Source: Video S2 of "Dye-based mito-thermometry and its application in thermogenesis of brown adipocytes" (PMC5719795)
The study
The authors develop a way to follow mitochondrial temperature in living cells with two dyes that accumulate in mitochondria, and apply it to heat production in primary cultured brown adipocytes (species not given in the text available here).

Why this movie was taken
It shows the raw channels behind a ratio movie of cells treated with 0.1 µmol/L norepinephrine (NE), a sympathetic neurotransmitter. Confocal images; the same field is shown twice. Left, red: RhB-ME, a temperature-sensitive dye that fluoresces less as temperature rises. Right, green: Rh800, a mitochondrial marker whose fluorescence is insensitive to temperature. Uptake of both dyes depends on mitochondrial membrane potential, so the authors use the Rh800 to RhB-ME ratio as the thermal readout. The printed clock runs from -5.0 to 45.0 min over 85 frames (about 0.6 min apart if evenly spaced); negative times appear to be before NE, and an "NE" label marks treatment. Scale bar 20 µm.

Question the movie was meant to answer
Does the signal of each dye change in individual brown adipocytes after NE, and if so, when and in which cells?

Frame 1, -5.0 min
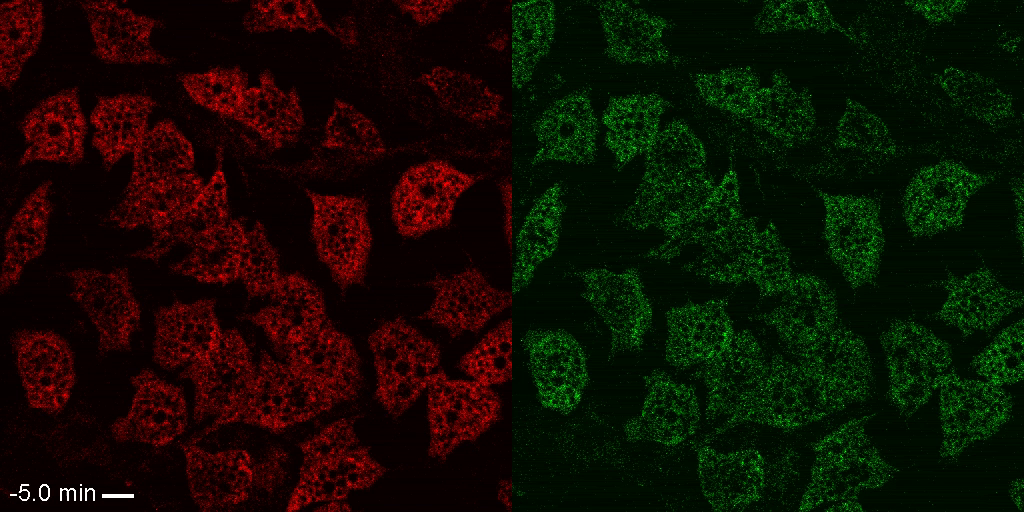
These brown adipocytes are at rest, five minutes before norepinephrine, with mitochondria polarised enough to hold both cationic dyes. RhB-ME and Rh800 fill the same cytoplasm as a dense granular mesh, fitting tightly packed mitochondria. The many small round gaps excluding both dyes are most likely lipid droplets, the multilocular fuel store typical of brown fat; the larger gaps in some cells could be nuclei or bigger droplets. Thin, faintly labelled cells between them are probably undifferentiated stromal cells or preadipocytes with fewer mitochondria.

In brown fat generally, norepinephrine acts through β-adrenergic receptors, cAMP and protein kinase A to release fatty acids from droplets. These fuel respiration and activate UCP1, which lets protons back across the inner membrane without making ATP, so the energy leaves as heat and membrane potential can fall.

The experiment therefore has two effects to separate: warming alone should dim RhB-ME and spare Rh800, whereas depolarisation could release both dyes. Adipocytes already differ in RhB-ME brightness, but mitochondrial content, dye loading, potential and focal plane could all contribute, so one frame cannot rank their temperatures. Each cell's own baseline is the useful reference.

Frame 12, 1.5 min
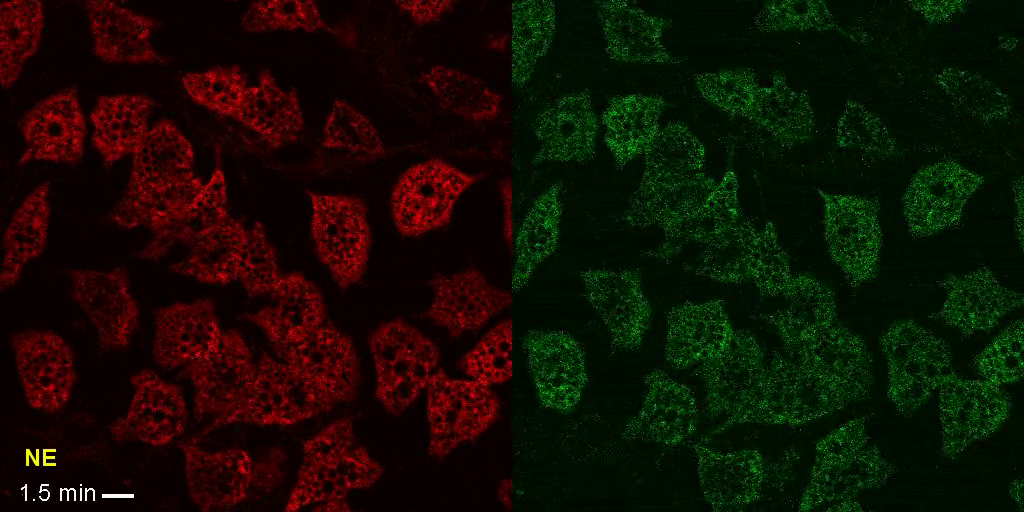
The adipocytes have had norepinephrine for only 1.5 minutes, and none yet shows a clear loss of either dye. RhB-ME and Rh800 still fill the mitochondria-rich cytoplasm, bright and dim cells keep their ranking, and the droplet-like gaps persist, so there is no sign yet of strong heating, broad depolarisation or visible fat depletion. Receptor, cAMP and protein kinase A signalling has probably begun, but neither dye reports it. Fatty acids must then build up enough to activate UCP1, and the heat must outpace its loss to the medium, so a lag is expected.

The baseline also sets a caution. About four minutes before treatment both dyes dimmed briefly and the droplet outlines blurred, then recovered, which fits a focus shift better than physiology. RhB-ME also looked smoother before norepinephrine arrived, so that texture change cannot be credited to the hormone. A real response should persist and differ between the dyes or between cells.

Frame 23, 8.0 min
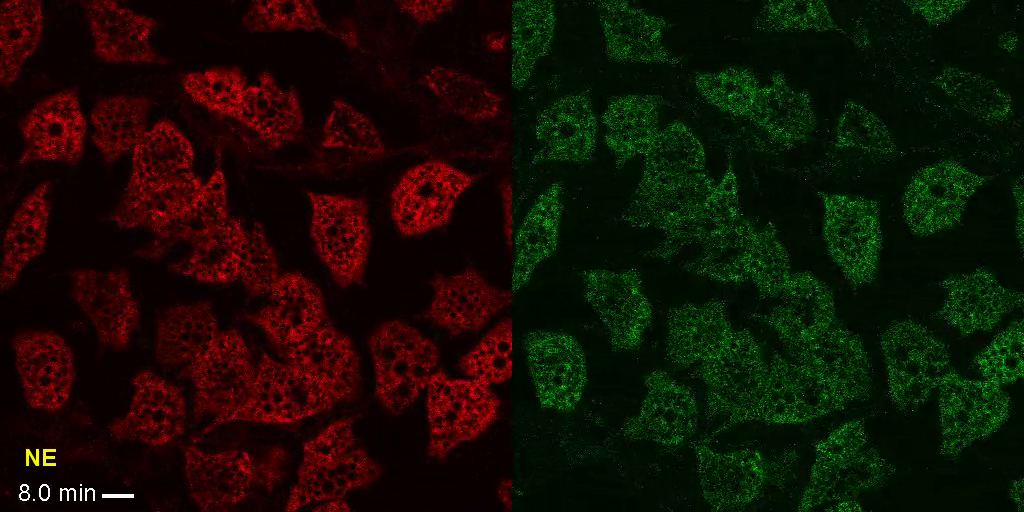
The first adipocytes are now responding to norepinephrine, one by one rather than as a sheet. Two cells, one near the upper left and one at the left edge of the large lower cluster, lose RhB-ME from about 4.5–5.5 minutes and are down to roughly three quarters of their resting signal by 8 minutes. A third, the lower of two abutting cells at the bottom of the field, dims more modestly over the same minutes. The cell at the lower end of the central chain may just be starting to fade.

Before any of this, nearly every adipocyte brightened in both dyes, and those not yet responding are now about 10% above rest, so focus drift or bleaching across the field cannot explain the losses. A rise in both fits stronger mitochondrial polarisation or continued dye uptake; similar mouse cultures contain both depolarising and hyperpolarising cells after norepinephrine (PMC5680398).

In the first two cells Rh800 falls later and less. The stronger RhB-ME loss fits warming, while the Rh800 decline suggests some depolarisation too, as expected if UCP1 is letting protons back in. Their larger droplet gaps remain.

The uneven timing is unexplained. In those cultures all adipocytes made UCP1, in varying amounts, and neither that nor lipase activation fully predicted the response (PMC5680398).

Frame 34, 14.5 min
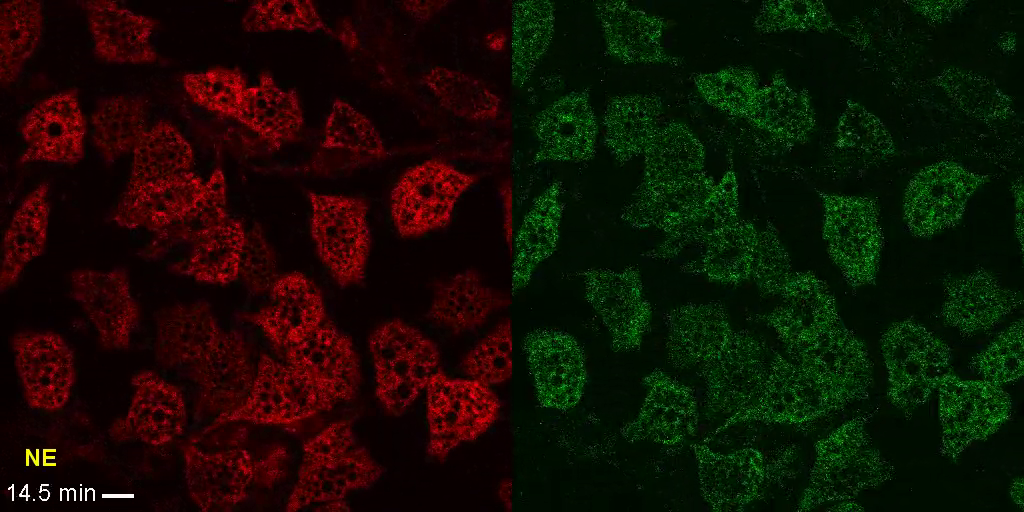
Norepinephrine is recruiting more adipocytes, each on its own schedule. The suspected responder at the lower end of the central chain is now confirmed by its loss of RhB-ME, and a cell at the top edge toward the right fades between about 8 and 14 minutes. In the large lower cluster, the cell beside the first responder dims from about 12 minutes. At the right, an edge cell dims over several minutes from about 8, and the spiky cell above it drops mainly after 12. The early responders stay dim, so their response is sustained, while many adipocytes remain bright.

RhB-ME falls first and Rh800 follows a few minutes behind: the spiky cell has already lost much of its RhB-ME while its Rh800 is only beginning to come down. Early warming would do this, but so would RhB-ME escaping faster than Rh800 as potential falls. The sharp borders with bright, touching neighbours also matter: heat should cross a cell width in well under a second, so a large, lasting temperature step between them is hard to explain by warming alone. Cell-autonomous loss of potential, and so of dye, could produce such borders. Large droplets persist, showing no obvious fuel depletion.

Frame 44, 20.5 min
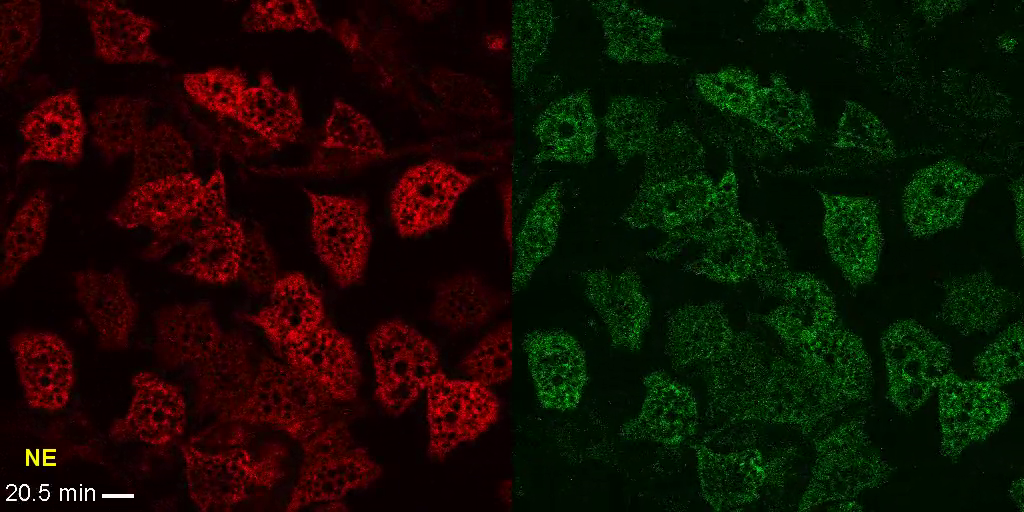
Norepinephrine is recruiting its largest group of adipocytes so far, and depolarisation now looks like a substantial part of the response. In the large lower cluster, the lowest cell loses RhB-ME from about 15 minutes and is clearly dimmer by 18.5, while the two cells above it stay bright. The cell at the top of the central chain, the upper of the two abutting cells at the bottom, and the cell at the top-left edge fade over the same period. The elongated left-edge cell and the fainter cell beside it begin to fall at about 19 minutes. Earlier responders show no recovery.

The new responders also lose Rh800, usually after RhB-ME. The cell near the upper right loses about a third to a half of RhB-ME and somewhat less Rh800, and its granular texture blurs. Warming alone would not do this; falling potential fits, though a focal shift could contribute in that cell.

Recruitment from neighbour to neighbour in the lower cluster might reflect local signals or simply chance; the bright cells touching it argue against heat simply spreading. Non-responders are now roughly 20–25% brighter in both dyes than at rest. Because that rise began before any cell dimmed, dye released by responders cannot be its only source; continued loading or higher potential is likelier. Droplet gaps remain visible in the newly dimmed cluster cell.

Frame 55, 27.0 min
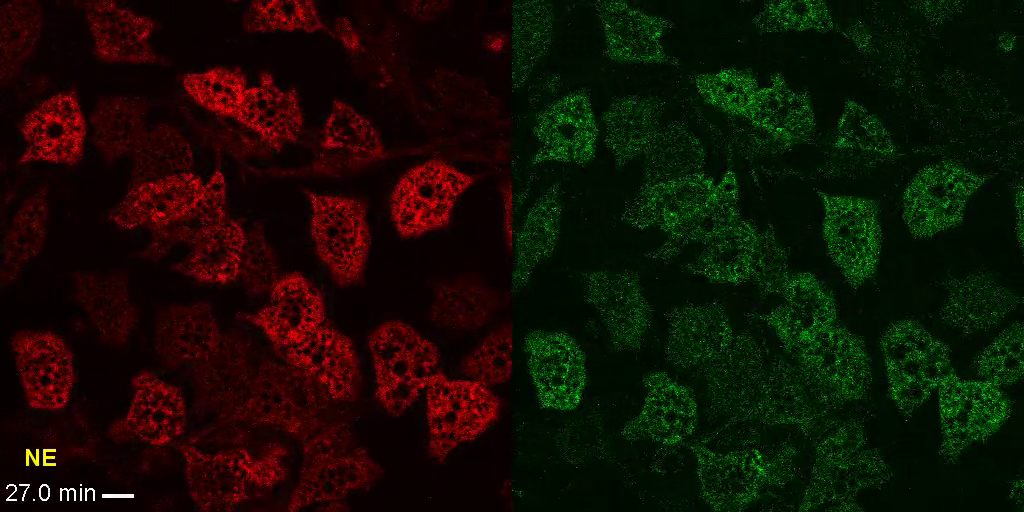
Recruitment by norepinephrine has slowed: the adipocytes fading now began just before this interval, and no new one clearly starts. The elongated cell at the left edge, which started to fall at about 19 minutes, has passed half of its RhB-ME decline by 22 and is dim by 27. The fainter cell between it and the lower cluster follows almost the same course, after brightening earlier like the rest. Both also lose Rh800, with a lag of two to three minutes in the elongated cell, so warming alone does not account for the change and falling potential probably contributes.

Neither cell visibly touches an earlier responder, so direct contact is not required; a diffusible signal or an independent delay remains possible. A cell should reach thermal balance with the medium within about a second, so a decline lasting minutes more likely follows the build-up of uncoupling or the escape of dye.

Earlier responders stay dim, while about half of the adipocytes still hold both dyes after 27 minutes at the same dose. In similar mouse cultures the split persisted at a hundredfold higher dose, so too little hormone is an unlikely reason; varying UCP1 content accounted for only part of it (PMC5680398). Droplet gaps persist in dim and bright cells alike.

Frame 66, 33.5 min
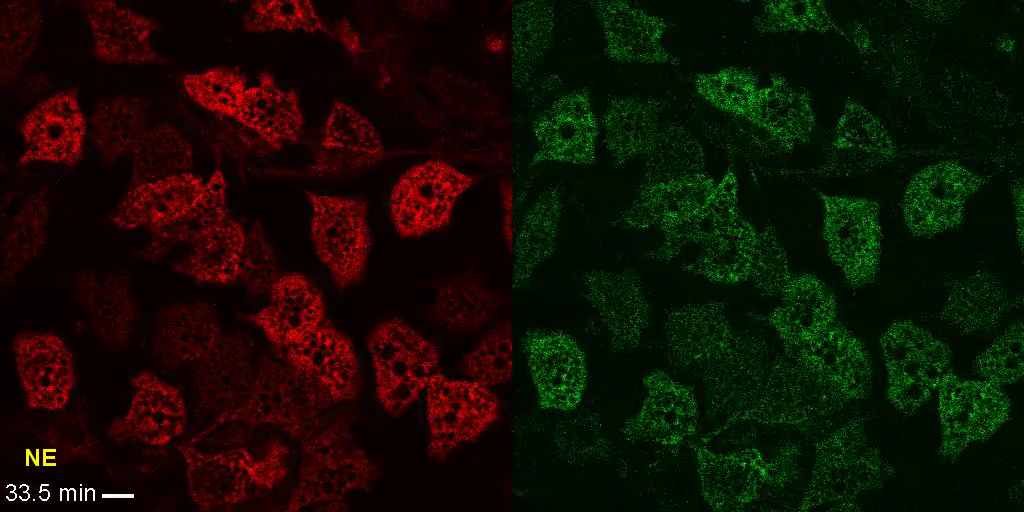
The population sits for now in two states, with no clear new adipocyte recruited between 27 and 33.5 minutes. The responders stay dim in RhB-ME, the elongated left-edge cell reaching its lowest level, while most bright cells keep their signal. That retention under the same illumination makes bleaching a poor explanation for the split.

Rh800 has kept falling in many responders after RhB-ME levelled off, so the excess of Rh800 over RhB-ME, largest in the minutes after each cell's drop, has narrowed in most of them. Loss of both dyes through lower potential fits this better than a temperature that stays high. Some of each dye remains, so their mitochondria have probably not lost all potential. A partial, sustained uncoupling would fit: with UCP1 open, respiration keeps pumping protons and balances the leak at a lower potential. Dye that escaped into the medium could also return slowly or incompletely.

One of the bright pair at the lower right behaves differently: it slips back from its peak by about a tenth in RhB-ME while Rh800 holds. That pattern is what mild warming without depolarisation would give, but selective loss of RhB-ME could also produce it. No cell shows clear fat depletion.

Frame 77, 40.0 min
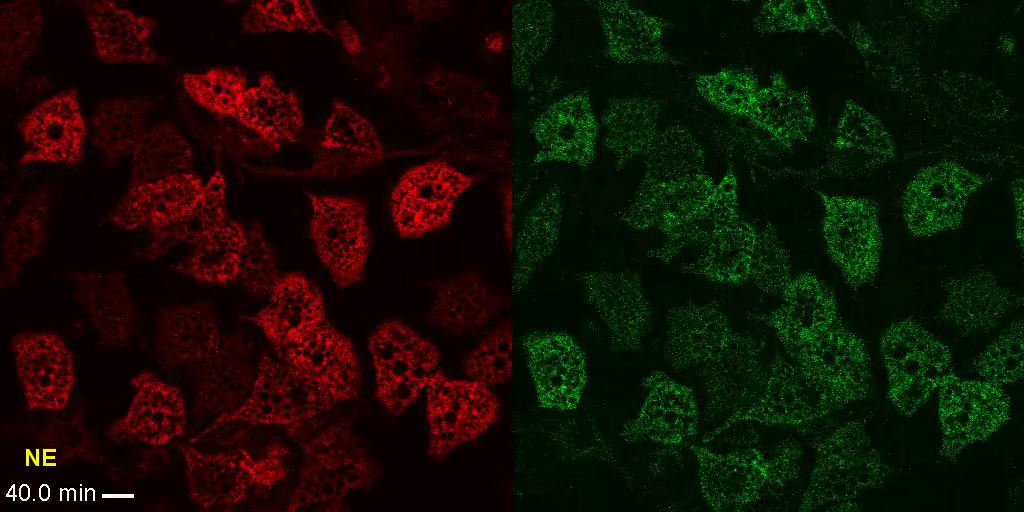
One adipocyte is now reversing its response to norepinephrine, the first clear recovery in this movie. The lowest cell of the large lower cluster, which had dimmed by 18.5 minutes, regains RhB-ME gradually from about 36 minutes and by 40 is close to its resting brightness. Its Rh800 rises too, so cooling alone is not enough; its mitochondria have probably regained potential and pulled both dyes back in. A local focus change or cell movement could add to this, but the adjoining bright cells hold steady. The cell near the upper right and the elongated left-edge cell also edge upward after about 38 minutes, too slightly yet to count.

The two early responders beside the recovering cell stay dim, so recovery, like recruitment, is set cell by cell. Fading β-adrenergic signalling or falling free fatty acids could let nucleotides inhibit UCP1 again, though none of these is measured here. Cultured brown adipocytes do repolarise once norepinephrine is washed out (PMC3983686); here no washout is mentioned.

Responding is therefore reversible, and this cell's mitochondria were not permanently damaged. Its droplet gaps persist, so fuel exhaustion is an unlikely reason for the reversal.

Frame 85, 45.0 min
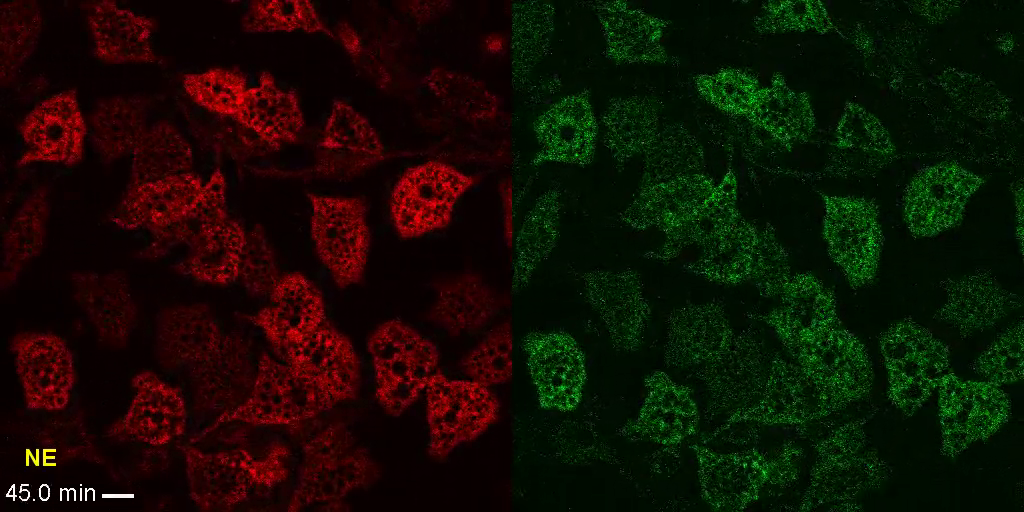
The adipocytes end the movie in different states, with no clear new recruit after 40 minutes and a second reversal under way. The lowest cell of the large lower cluster keeps climbing in RhB-ME to about its resting level and holds its Rh800, so its recovery is sustained rather than a flicker. The two early responders beside it remain dim, while the spiky cell and the elongated left-edge cell have regained only a little RhB-ME.

The adipocyte near the upper right now brightens in both dyes to roughly 80–90% of rest by 45 minutes, and its granular rim and droplet gaps return. Repolarisation is the likeliest reading, since its bright neighbours show no matching change in sharpness, though a local shift in its height could add to it.

Over 45 minutes, then, norepinephrine was followed by dye loss in about half of the adipocytes, beginning between about 4 and 19 minutes, with two reversals. The others brightened in both dyes and mostly stayed so. Because Rh800 usually followed RhB-ME down, the movie supports cell-by-cell uncoupling more firmly than any particular temperature rise. Without an untreated control here, the hormone's causal role rests on timing.

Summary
Brown adipocytes draw both cationic dyes into polarised mitochondria packed among lipid droplets. In brown fat generally, norepinephrine drives lipolysis, and the fatty acids activate UCP1. Protons then leak back without making ATP, releasing heat and lowering membrane potential. Warming dims RhB-ME, while depolarisation can release both dyes.

At -5 min the adipocytes held both dyes, with differing brightness, and 1.5 min after norepinephrine no clear loss had begun. Nearly all cells then brightened in both dyes. About half later dimmed, each on its own schedule: two clearly and a third modestly by 8 min, most of the rest between 8 and 18 min, and the elongated left-edge cell and its faint neighbour from about 19 min. RhB-ME usually fell first, with Rh800 following minutes later. The others never clearly dimmed, even when touching responders, and ended roughly 20–40% brighter than at rest. Most responders stayed dim, but the lowest cell of the large lower cluster regained both dyes from about 36 min, and the cell near the upper right followed from about 38 min. Droplets were not visibly exhausted. Cell-by-cell uncoupling is the likeliest explanation, with an unknown contribution from warming.

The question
The movie largely answers this. RhB-ME falls in about 15 of 33 adipocytes that can be followed: compare -5 with 8 min for the first responders, and 8 with 20.5 and 33.5 min for later ones. Rh800 falls in the same cells, later and usually somewhat less. The excess of Rh800 over RhB-ME is greatest within several minutes of each cell's drop and then shrinks in most. Comparing 33.5 with 45 min shows recovery of both dyes in two cells.

Onsets are uncertain by a minute or so because the changes are gradual. Without an untreated control, attribution to norepinephrine rests on timing, and the five-minute baseline is too short to say how much of the general brightening is ongoing dye uptake. The raw channels alone cannot separate heat from depolarisation or give a temperature. In the companion movie with the uncoupler CCCP, the ratio rises in nearly all cells, so adipocytes in such cultures can generally show the change; but CCCP also depolarises, so it does not separate the two causes either.

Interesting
1. Two adipocytes regained both dyes although no washout is mentioned. Receptor desensitisation or renewed UCP1 inhibition could allow repolarisation. The first recovery is clear and the second likely; the cause is a guess. A second norepinephrine dose or forskolin, with a cAMP sensor, would test whether signalling had faded.

2. Touching adipocytes kept opposite states for tens of minutes, although heat should even out between them quickly. Depolarisation and dye loss probably create much of the contrast. I am fairly confident of the borders, moderately of this reading; how far a single cell can warm itself is disputed (PMC7242542, PMC5937889). One lower-right adipocyte lost some RhB-ME while Rh800 held, the pattern closest to warming alone. An independent potential probe, a non-leaking thermometer and UCP1 staining of the same cells would test this; UCP1-null cells would test its requirement.

3. The cells that did not dim gained both dyes after norepinephrine, faster than in the brief baseline. Similar mouse cultures contain a hyperpolarising population, not explained by absence of UCP1 (PMC5680398), so this may be a response in its own right; continued dye loading is the main alternative. Confidence is moderate. A faint cell beside the bottom-centre adipocyte more than doubled in both dyes from about 4 min onward, but it also sharpened, so it may have moved into focus. Z-stacks, constant dye perfusion and a vehicle control would help distinguish these.

